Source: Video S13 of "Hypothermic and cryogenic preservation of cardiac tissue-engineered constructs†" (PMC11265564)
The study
The authors build cardiac constructs from human iPSC-derived cardiomyocytes (90%) and human fetal cardiac fibroblasts (10%) in a gelatin-collagen hydrogel, supported by a melt-electrowritten polycaprolactone scaffold with hexagonal cells (side 400 µm). They store constructs cold or frozen for 3 days and compare them, after rewarming, with unpreserved controls.

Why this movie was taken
It belongs to a set comparing cardiomyocyte ages and storage methods. This construct was made with day-21 cardiomyocytes, cultured 7 days, fast frozen (-80 °C isopropanol bath in DMSO-containing freezing medium, then -150 °C), thawed at 37 °C and filmed 3 days later (D7+3). Single bright-field view, no fluorescent marker, construct kept at 37 °C. Videos were stated to last 20 s; no clock or scale bar is shown, and many frames are duplicates.

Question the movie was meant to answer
Is there contractile movement in this construct after storage and, if so, where, how often and how coordinated?

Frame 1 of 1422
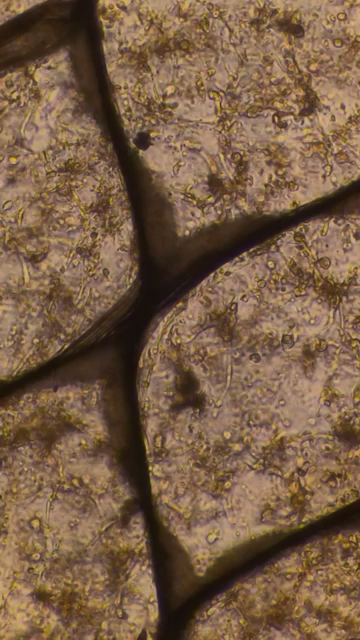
This is a small piece of engineered heart muscle: iPSC-derived cardiomyocytes and a minority of cardiac fibroblasts share a gelatin-collagen gel, held by polycaprolactone walls that show as the dark, opaque network. In a working construct, cardiomyocytes depolarise, calcium enters and triggers release from the sarcoplasmic reticulum, and sarcomeres shorten. Gap junctions pass the impulse between touching cells, while fibroblasts and collagen carry the force, so a connected tissue tugs on its gel in one rhythm. Freezing threatens each step through ice, osmotic stress and DMSO exposure, which can rupture membranes, disrupt sarcomeres and break cell contacts. The movie asks whether, three days after thawing, any cells still contract, and whether they do so together.

The gel still fills the compartments and holds many cells, so the construct has kept its overall structure. Some cells are elongated, including slender ones lying along the wall, which suggests spreading and attachment, probably partly by fibroblasts. Many others are small and round, either unspread or damaged; bright field cannot settle viability. Cells gather in dense clusters separated by sparse gel, so electrical coupling may be patchy, with clusters beating independently. A single frame cannot show beating; displacement of clusters or neighbouring gel would reveal it.

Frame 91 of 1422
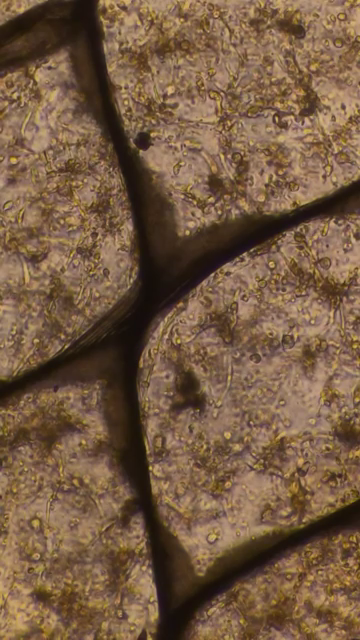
The construct is contracting, but in small separate groups rather than as one tissue. At the start, two groups are already shortened: dense cells around a dark club-shaped body deep in the upper compartment, and a dark-centred cluster beside the end of the bent slender cell in the large compartment. Both let go. Then other groups shorten in turn: a dark-rimmed round body beside the curved wall, cells across that wall near the central junction, branched cells on the far side of the large compartment, gel in its lower corner, and the gel around the dark clump, which pulls in and lets go.

The movements are only about 1 to 3 µm, judged from the 400 µm scaffold cells, so they are easy to overlook in a wide view. If the movie lasts about 20 s, all this happens in about 1.3 s. Shortening and release like this needs excitation, calcium release and working sarcomeres, so at least some cardiomyocytes survived thawing with that machinery intact. Groups starting at different moments suggest that no single impulse spreads through the gel.

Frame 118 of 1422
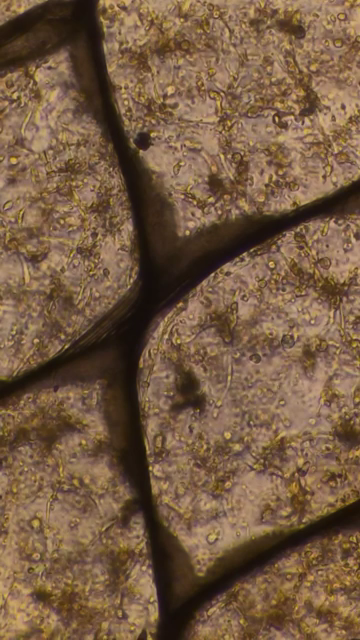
Several groups are relaxing. The branched cells on the far side of the large compartment, the dark-rimmed round body beside the curved wall and the gel in the lower corner all return toward their resting positions, while the cells across the wall near the central junction are only beginning to let go. The dense group deep in the upper compartment stays at rest.

If the movie lasts about 20 s, this stretch lasts roughly 0.4 s, about the time a group takes to return. In cardiomyocytes, relaxation requires calcium to be pumped back into the sarcoplasmic reticulum and expelled across the membrane; stretched gel and scaffold then help pull the cells out again. Their return to about the same place therefore suggests that these cells still clear calcium and that the gel is still elastic. Bright field shows only the movement, so the calcium step is inferred.

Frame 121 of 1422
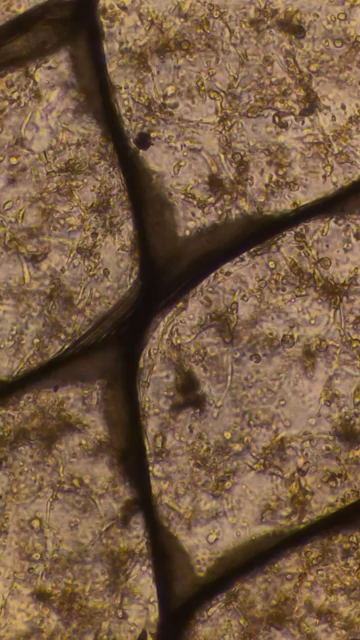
The groups are caught in mid-phase during this brief step. In the lower left compartment, the cells between two arched processes start to shorten, while the cells beside the wall near the central junction continue to relax. The larger groups in the upper compartment and across the large one are at or near rest.

If the movie lasts about 20 s, only some 40 ms pass, far less than the roughly 0.3 to 0.4 s these groups take to go from rest to full shortening, so only a small part of each movement can be seen. One group shortening while another relaxes shows that they are not driven by the same impulse at this moment.

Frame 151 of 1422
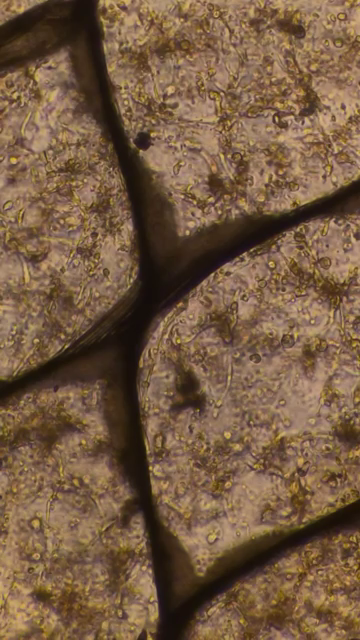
Most of the large groups are between beats, but the construct is not silent. In the lower left compartment, the cells between two arched processes go through most of a beat and a second group nearer the wall finishes relaxing. Toward the end, a hooked cell in the upper compartment begins to shorten and the gel around the dark clump starts to draw in again.

The branched, interconnected cells left of the upper wall, good candidates for a coupled group, show no shortening above the measurement noise here. Branches in contact therefore do not guarantee an active group; those cells may be fibroblasts, unexcited cardiomyocytes or dead cells. If the movie lasts about 20 s, this interval covers roughly 0.4 s, shorter than the pause of most of the groups seen so far, so resting here says little about whether a group is alive.

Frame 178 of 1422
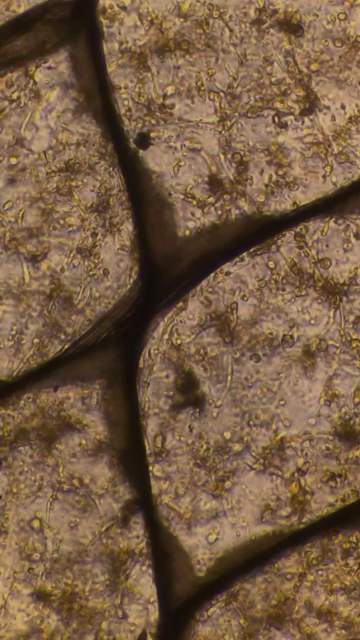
Three neighbouring groups in the upper compartment contract in this interval. The hooked cell is already shortening; the dense group around the dark club-shaped body then pulls its two sides together, and a club-ended process on the cluster near the upper wall retracts toward its base. The gel around the dark clump in the large compartment also contracts.

If the movie lasts about 20 s, this lasts roughly 0.4 s, and the three upper groups start within about 0.3 s of one another. Close timing could mean that an impulse passed between them, or simply that independent rhythms happened to coincide; one beat cannot decide. The opposite sides of the dense group move toward each other, which is what active shortening does. Drift or stage movement would carry both sides the same way.

The club-ended process moves furthest, its tip by roughly 5 µm, probably because its free end meets little resistance in the sparse gel.

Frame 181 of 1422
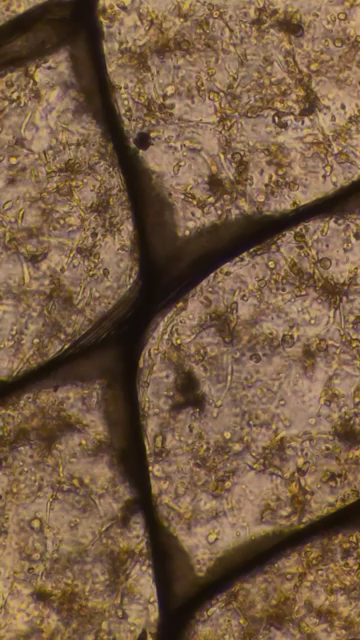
The upper compartment is held near full contraction. The dense group, the hooked cell and the retracted club-ended process all stay shortened, while the gel around the dark clump in the large compartment has passed its peak and is starting to relax.

If the movie lasts about 20 s, only some 40 ms pass here, so little movement is expected. The hold itself is informative: shortening lasts while calcium stays high enough to keep cross-bridges cycling, so neighbouring groups in different phases must have separate calcium transients. This is inferred from motion, since no calcium dye is present.

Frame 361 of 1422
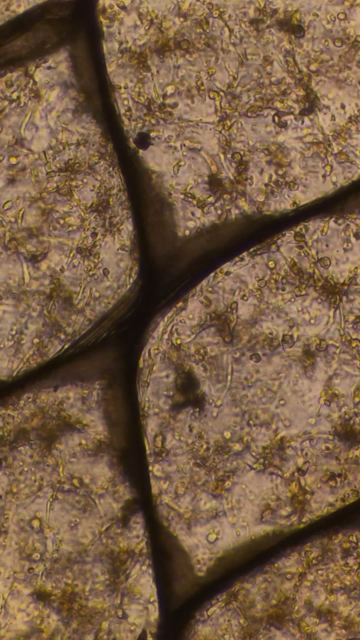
The groups now show that they keep different rhythms. The dense group in the upper compartment relaxes and beats again, and the gel around the dark clump beats a second time and starts a third. The club-ended process near the upper wall meanwhile only creeps back from its single retraction. In the large compartment, the branched cells on the far side, the dark-centred cluster and the dark-rimmed round body start within about 0.3 s of one another; the cells across the curved wall follow, and the lower corner comes later.

If the movie lasts about 20 s, this interval spans roughly 2.5 s. The dense group repeats after about 2 s and the dark clump's gel after about 1.3 s. The club-ended process takes some 2 s to shorten and return, against under 1 s for the dense group. Its slow, two-step recoil could mean slow calcium removal, a long action potential, or a thin process returning against little elastic force.

Regular repetition at separate sites points to several active pacemakers, not one failed one.

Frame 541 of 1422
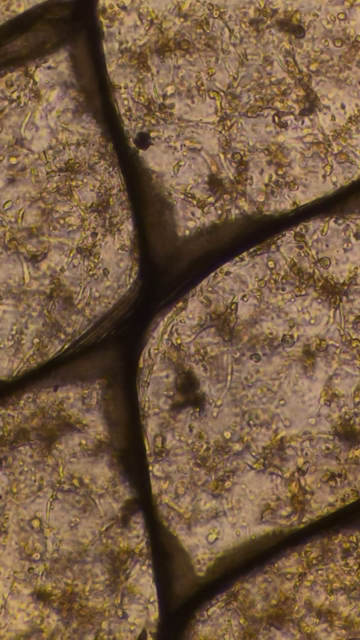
Every main group beats again, each on its own schedule. The branched cells on the far side of the large compartment and the spiky aggregate lead, followed by the gel around the dark clump, the dense group in the upper compartment, the dark-rimmed round body and the cells across the curved wall. The lower corner, the dark-centred cluster and the club-ended process come last.

If the movie lasts about 20 s, these 2.5 s give repeat times of about 1.3 s for the dark clump's gel, 2.7 s for the far-side branched cells and 5 s for the club-ended process. In 13 single iPSC-derived cardiomyocytes, spontaneous rates ranged from 12 to 66 beats per minute (PMC3984432), so this spread is what unsynchronised cells can show. Functional coupling normally lets the fastest group drive the rest. Here the slower groups do not follow the dark clump, so excitation probably fails to cross the sparse gel between them.

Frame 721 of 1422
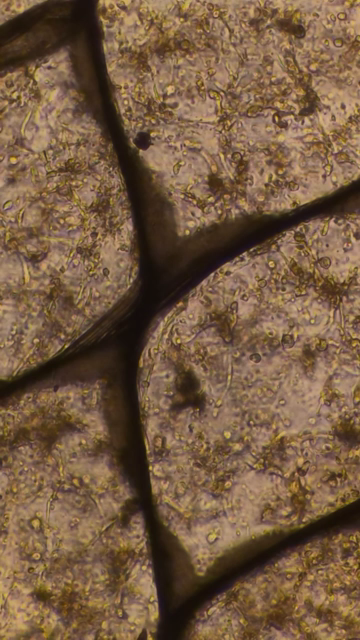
The separate rhythms continue. The dense group in the upper compartment contracts once, as do the far-side branched cells and the spiky aggregate in the large one, while the gel around the dark clump finishes one beat, completes another and is about to start a third. The dark-rimmed round body and the cells across the curved wall start together here.

That pair is a useful warning. The cells across the wall began about 0.2 s after the round body two beats ago, slightly after it one beat ago, and now at the same moment. A fixed delay would suggest conduction; a shrinking one suggests two pacemakers with slightly different periods drifting into step. If the movie lasts about 20 s, their periods are about 3.2 and 3.1 s. The wall between them makes electrical contact unlikely in any case.

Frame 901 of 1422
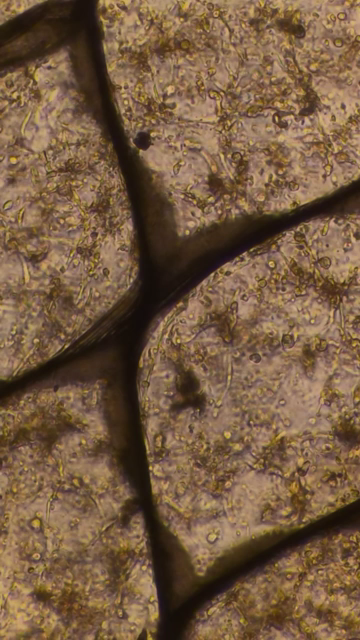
The groups fall into partial step by chance. The dense group in the upper compartment, the hooked cell beside it and the dark-centred cluster in the large compartment start within about 0.2 s of one another, and the far-side branched cells, the spiky aggregate and one beat of the dark clump's gel follow close together. The club-ended process then retracts for the third time and the lower corner contracts again.

On the previous round the dark-centred cluster began about 0.7 s after the dense group, so this near-coincidence does not show that they are coupled. The hooked cell and the club-ended process sit only some 50 µm apart, yet repeat about every 2.9 s and 4.8 s if the movie lasts about 20 s. Failed coupling therefore acts over very short distances, probably because the cells do not touch or their gap junctions do not carry enough current.

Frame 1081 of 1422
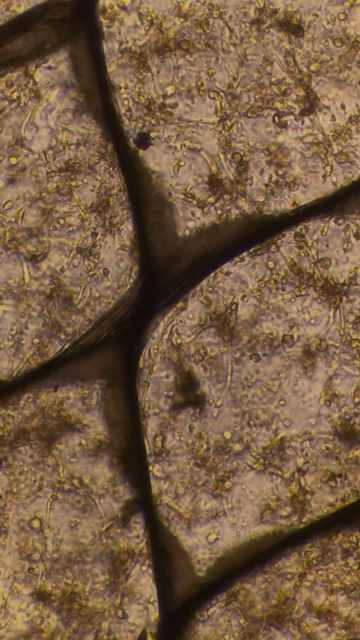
The construct keeps beating in pieces. The cells across the curved wall now start before the dark-rimmed round body, by about 0.2 s, reversing their earlier order and confirming that neither drives the other. The dense group in the upper compartment contracts and later starts again. The far-side branched cells, the hooked cell, the spiky aggregate and the lower corner each beat once, and the dark-centred cluster starts another beat near the end.

The rhythms differ in steadiness as well as rate. If the movie lasts about 20 s, the far-side branched cells repeat every 2.7 s or so with hardly any variation. The cells between the arched processes in the lower left compartment began with a beat about every 1.0 s and now take about 1.3 s. A slowing pacemaker could reflect less pacemaker current, slower calcium cycling or growing stress during filming; motion alone cannot say which.

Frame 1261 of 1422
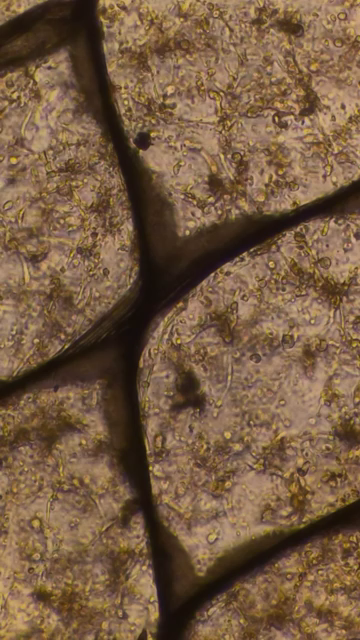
The local rhythms continue without merging. The cells across the curved wall start about 0.4 s before the dark-rimmed round body, the widest lead so far, so their phases go on slipping. The gel around the dark clump beats twice, the spiky aggregate and the lower corner beat, and the far-side branched cells contract again on time. In the upper compartment, the hooked cell and the club-ended process start within about 0.15 s of one another, and the dense group soon follows.

The filming date matters too. Three days after thawing, these cells have had time to clear DMSO and restore ion gradients, and regular beating suggests that many active groups have done so. Frozen iPSC-cardiomyocyte aggregates in another study beat spontaneously at about 10 to 17 per minute five days after thawing (PMC12800097), so slow post-thaw beating has a precedent. The fraction of cells that died remains unknown here.

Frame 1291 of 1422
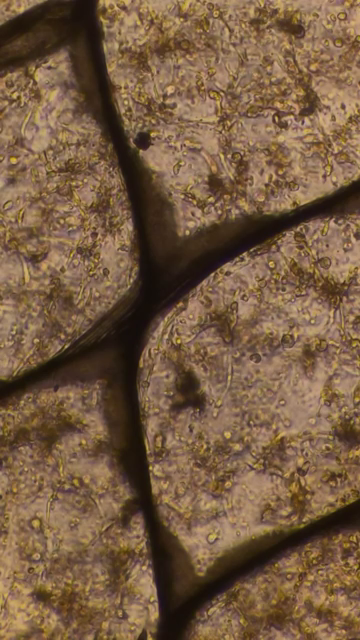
The dense group in the upper compartment relaxes fully, and the spiky aggregate begins to let go after its beat. The gel around the dark clump is contracting again and the cells between the arched processes in the lower left compartment start a beat. The club-ended process is still retracted and returns only slowly.

If the movie lasts about 20 s, views here are about 70 ms apart over 0.4 s, so single relaxations can be followed through several steps. Neighbours relax at very different speeds: the dense group is back at rest within about 0.3 s, while the club-ended process has recovered little. That contrast within one compartment and one medium points to properties of the cells or their attachments, since temperature and gel are shared. Whether slow calcium removal or weak elastic recoil is responsible cannot be told from motion.

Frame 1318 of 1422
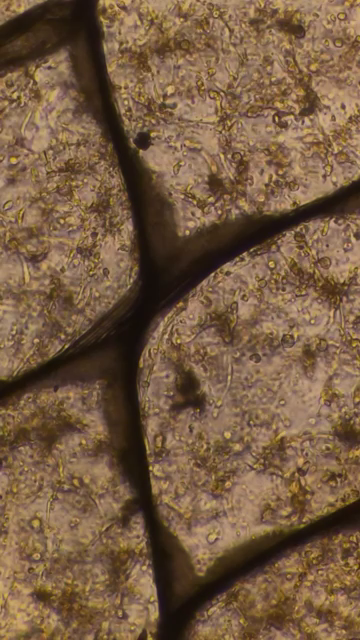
Many groups pause between beats here. The far-side branched cells, the dark-rimmed round body, the cells across the curved wall and the lower corner are at rest, and the spiky aggregate and the dark clump's gel return to theirs. Three sites are still away from rest: the club-ended process continues its slow return, a group in the lower left compartment stays contracted, and the dark-centred cluster in the large compartment begins to shorten at the end.

If the movie lasts about 20 s, this stretch lasts about 0.4 s. The pause is a coincidence of independent rhythms and not a shared resting phase, because the active sites ignore it. Such pauses also explain how beating this patchy could be mistaken for stillness when only a few moments or places are compared.

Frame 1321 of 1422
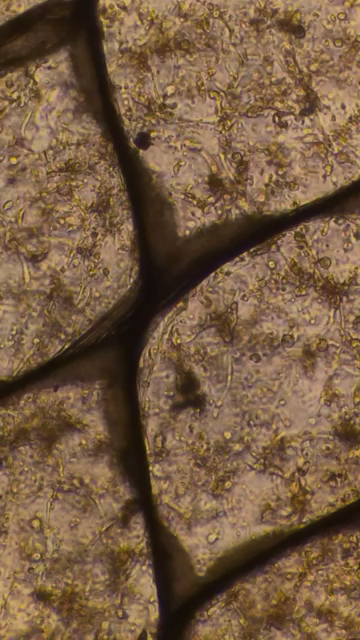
The dark-centred cluster beside the end of the bent slender cell is in the rising part of a contraction during this step, while the groups around it remain at rest. If the movie lasts about 20 s, only some 40 ms pass, about a tenth of the time this cluster takes to shorten fully, so the movement is small but continues the change that began just before.

The club-ended process in the upper compartment stays partly retracted. One group loading its gel while its neighbours stay slack means that the force remains local: the gel and the stiff scaffold absorb it, and the construct as a whole gains little tension.

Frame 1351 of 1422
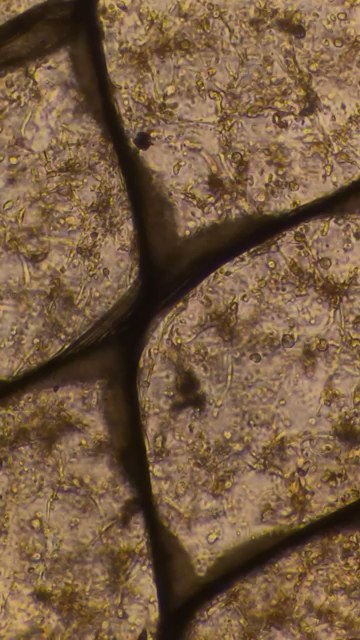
The large compartment becomes active again. The dark-centred cluster completes its shortening, the lower corner contracts shortly afterwards, the cells across the curved wall join at about the same time, and the gel around the dark clump begins another beat. In the upper compartment, the club-ended process finishes most of its return.

The gel around the dark clump moves as a rhythmic unit: gel on opposite sides is drawn in different directions, with gel below moving up toward it. The clump itself is blurred and lies out of focus, so the source could be the clump or muscle cells lying over or beside it. If it is the clump, dense cell masses can still be contractile here, and cannot be taken for dead cells from their darkness alone. If the movie lasts about 20 s, this interval lasts about 0.4 s.

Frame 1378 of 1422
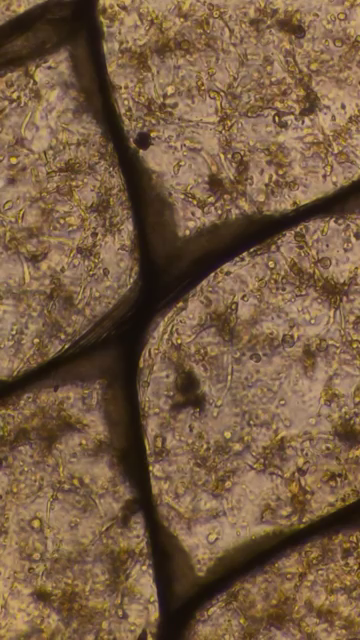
Two more groups begin to contract while others are still shortened. The dark-rimmed round body beside the curved wall and the far-side branched cells start near the end of the interval; the dark-centred cluster, the lower corner and the cells across the wall are held in contraction. The gel around the dark clump passes through its peak, and the club-ended process is back near its resting length.

So many groups shortened at once could suggest that the tissue is gathering into one beat, but their starts are spread over roughly 0.8 s if the movie lasts about 20 s. A conducted wave would cross a field this size much faster in coupled heart tissue. The overlap is more likely several slow rhythms, with contractions lasting about a second, meeting by chance.

The round body also shows that a rounded outline does not mean a dead or inactive cell.

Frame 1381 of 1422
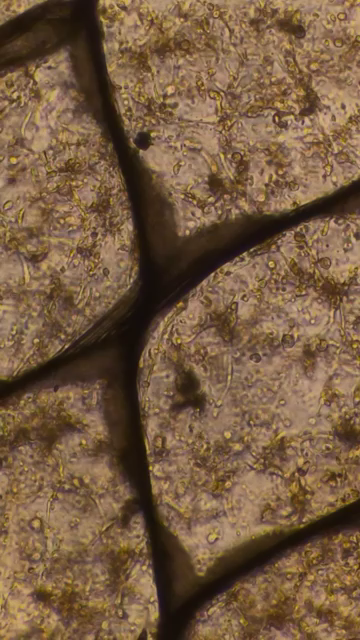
The dark-rimmed round body and the far-side branched cells go on shortening in this step, while the gel around the dark clump, which lies between them, relaxes. The dark-centred cluster and the cells across the curved wall remain shortened, and the lower corner is starting to let go.

If the movie lasts about 20 s, only some 40 ms pass, so each change is small. The opposite directions are still telling: a group that relaxes between two groups that are contracting cannot be following the same wave of excitation. The gel also transmits too little force for one group's pull to override its neighbours.

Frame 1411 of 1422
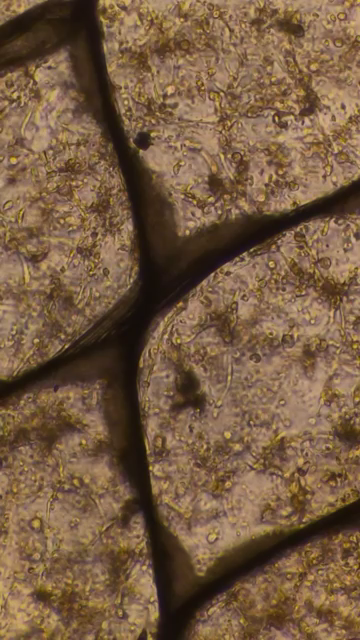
The active set changes again. The gel around the dark clump, the lower corner and then the dark-centred cluster relax, while the far-side branched cells, the dark-rimmed round body and the cells across the curved wall stay contracted. In the upper compartment, the hooked cell shortens and the dense group starts its tenth contraction, counting the one under way at the start.

If the movie lasts about 20 s, that dense group has kept a period of about 2.2 s throughout, and its neighbours have kept their own. The stiff scaffold holds the gel at its edges, so these scattered pulls mostly stretch nearby gel and recoil without combining into a visible shortening of the compartment.

Contraction is therefore present in at least four of the compartments in view, but there is no common rhythm.

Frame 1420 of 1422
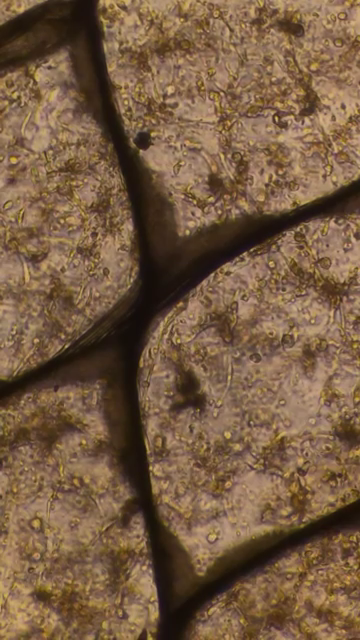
The construct is still beating piecemeal when the movie ends. The dense group in the upper compartment completes most of its shortening and the spiky aggregate in the large compartment is on the rise. The far-side branched cells, the dark-rimmed round body, the hooked cell and the cells across the curved wall remain shortened; the dark clump's gel, the lower corner and the club-ended process are at rest.

Not everything moves. The fine strand crossing the gel of the upper compartment and the paired slender cells beside the dark cluster shift by little more than the measurement noise, so they are either not contractile or not attached to a pulling group. If the movie lasts about 20 s, only some 0.13 s pass here. The overall reading is that excitation and contraction survive in many small groups three days after thawing, while coordination across the construct is missing. Whether freezing removed it cannot be judged from this construct alone.

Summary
This construct is engineered heart muscle: cardiomyocytes and fibroblasts in a gelatin-collagen gel anchored to polycaprolactone walls. In working muscle, depolarisation admits calcium, the sarcoplasmic reticulum releases more, and sarcomeres shorten; gap junctions spread the impulse and the matrix carries the force. Three days after thawing, many small groups of cells here still shorten and relax repeatedly, but each keeps its own time. The movements are only about 1 to 5 µm, so they are easy to miss in a wide view. Cells deep in the upper compartment pull together, a club-ended process near the upper wall retracts and creeps back, and in the large compartment the gel around the dark clump, the dark-centred cluster, the dark-rimmed round body, the far-side branched cells, the spiky aggregate and the lower corner all beat. Excitation, calcium cycling and sarcomeres therefore probably work in these groups, though only motion is seen. What is missing is a shared rhythm. Some cells, such as the branched ones left of the upper wall, show no movement above noise; whether they are alive is unknown.

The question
There is contractile movement, in at least four of the compartments in view and with at least ten separate rhythms. If the movie lasts 20 s, the clearest groups repeat every 1.0 to 4.9 s (about 0.2 to 1 Hz): roughly 1.0 s, slowing to about 1.4 s, for cells in the lower left compartment; 1.3 s around the dark clump; 2.2 s for the dense upper group; 2.7 s for the far-side branched cells; 3.2 s for the round body; 3.8 s for the dark-centred cluster; and 4.9 s for the club-ended process. The spread resembles that of single iPSC-cardiomyocytes, 12 to 66 beats per minute (PMC3984432). The groups are not coordinated. In the sister movies that, by file order, show the unpreserved and cold-stored day-21 constructs, virtually the whole field moves rhythmically, with one dominant beat. In the one that should show the day-14 fast-frozen construct, the same measurement found no convincing repeating beat. Fast freezing thus appears to leave local contraction but not tissue-wide coordination in this construct. It is one field of one construct, without a pre-freeze view, so the cause is not proved; lost cells, broken contacts and weak gap junctions would all leave islands like these.

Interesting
1. The club-ended process takes about 2 s to retract and return, with a slow second phase, while the dense group nearby takes under 1 s. The difference is clear; slow calcium removal, a long action potential or weak elastic recoil are all possible. Calcium and voltage dyes in the same cells would separate them.

2. The dark-rimmed round body and the cells across the curved wall look paired, but the second goes from starting about 0.2 s late to starting about 0.5 s early. This slip shows two independent pacemakers, so single coincidences should not be read as coupling. Connexin-43 staining and pacing at one site would show where conduction stops and whether gaps between groups are bridged by any live cell. Fibroblasts can link cardiomyocytes electrically but slow conduction (PMC3123623).

3. Steadiness differs between groups: the far-side branched cells vary by about 1% from beat to beat, whereas the lower left cells slow down and the spiky aggregate varies from about 2 to 3.3 s. This is measured, but its cause is open. Longer calcium recordings, compared with unfrozen controls, would test whether irregular groups carry residual freezing injury.

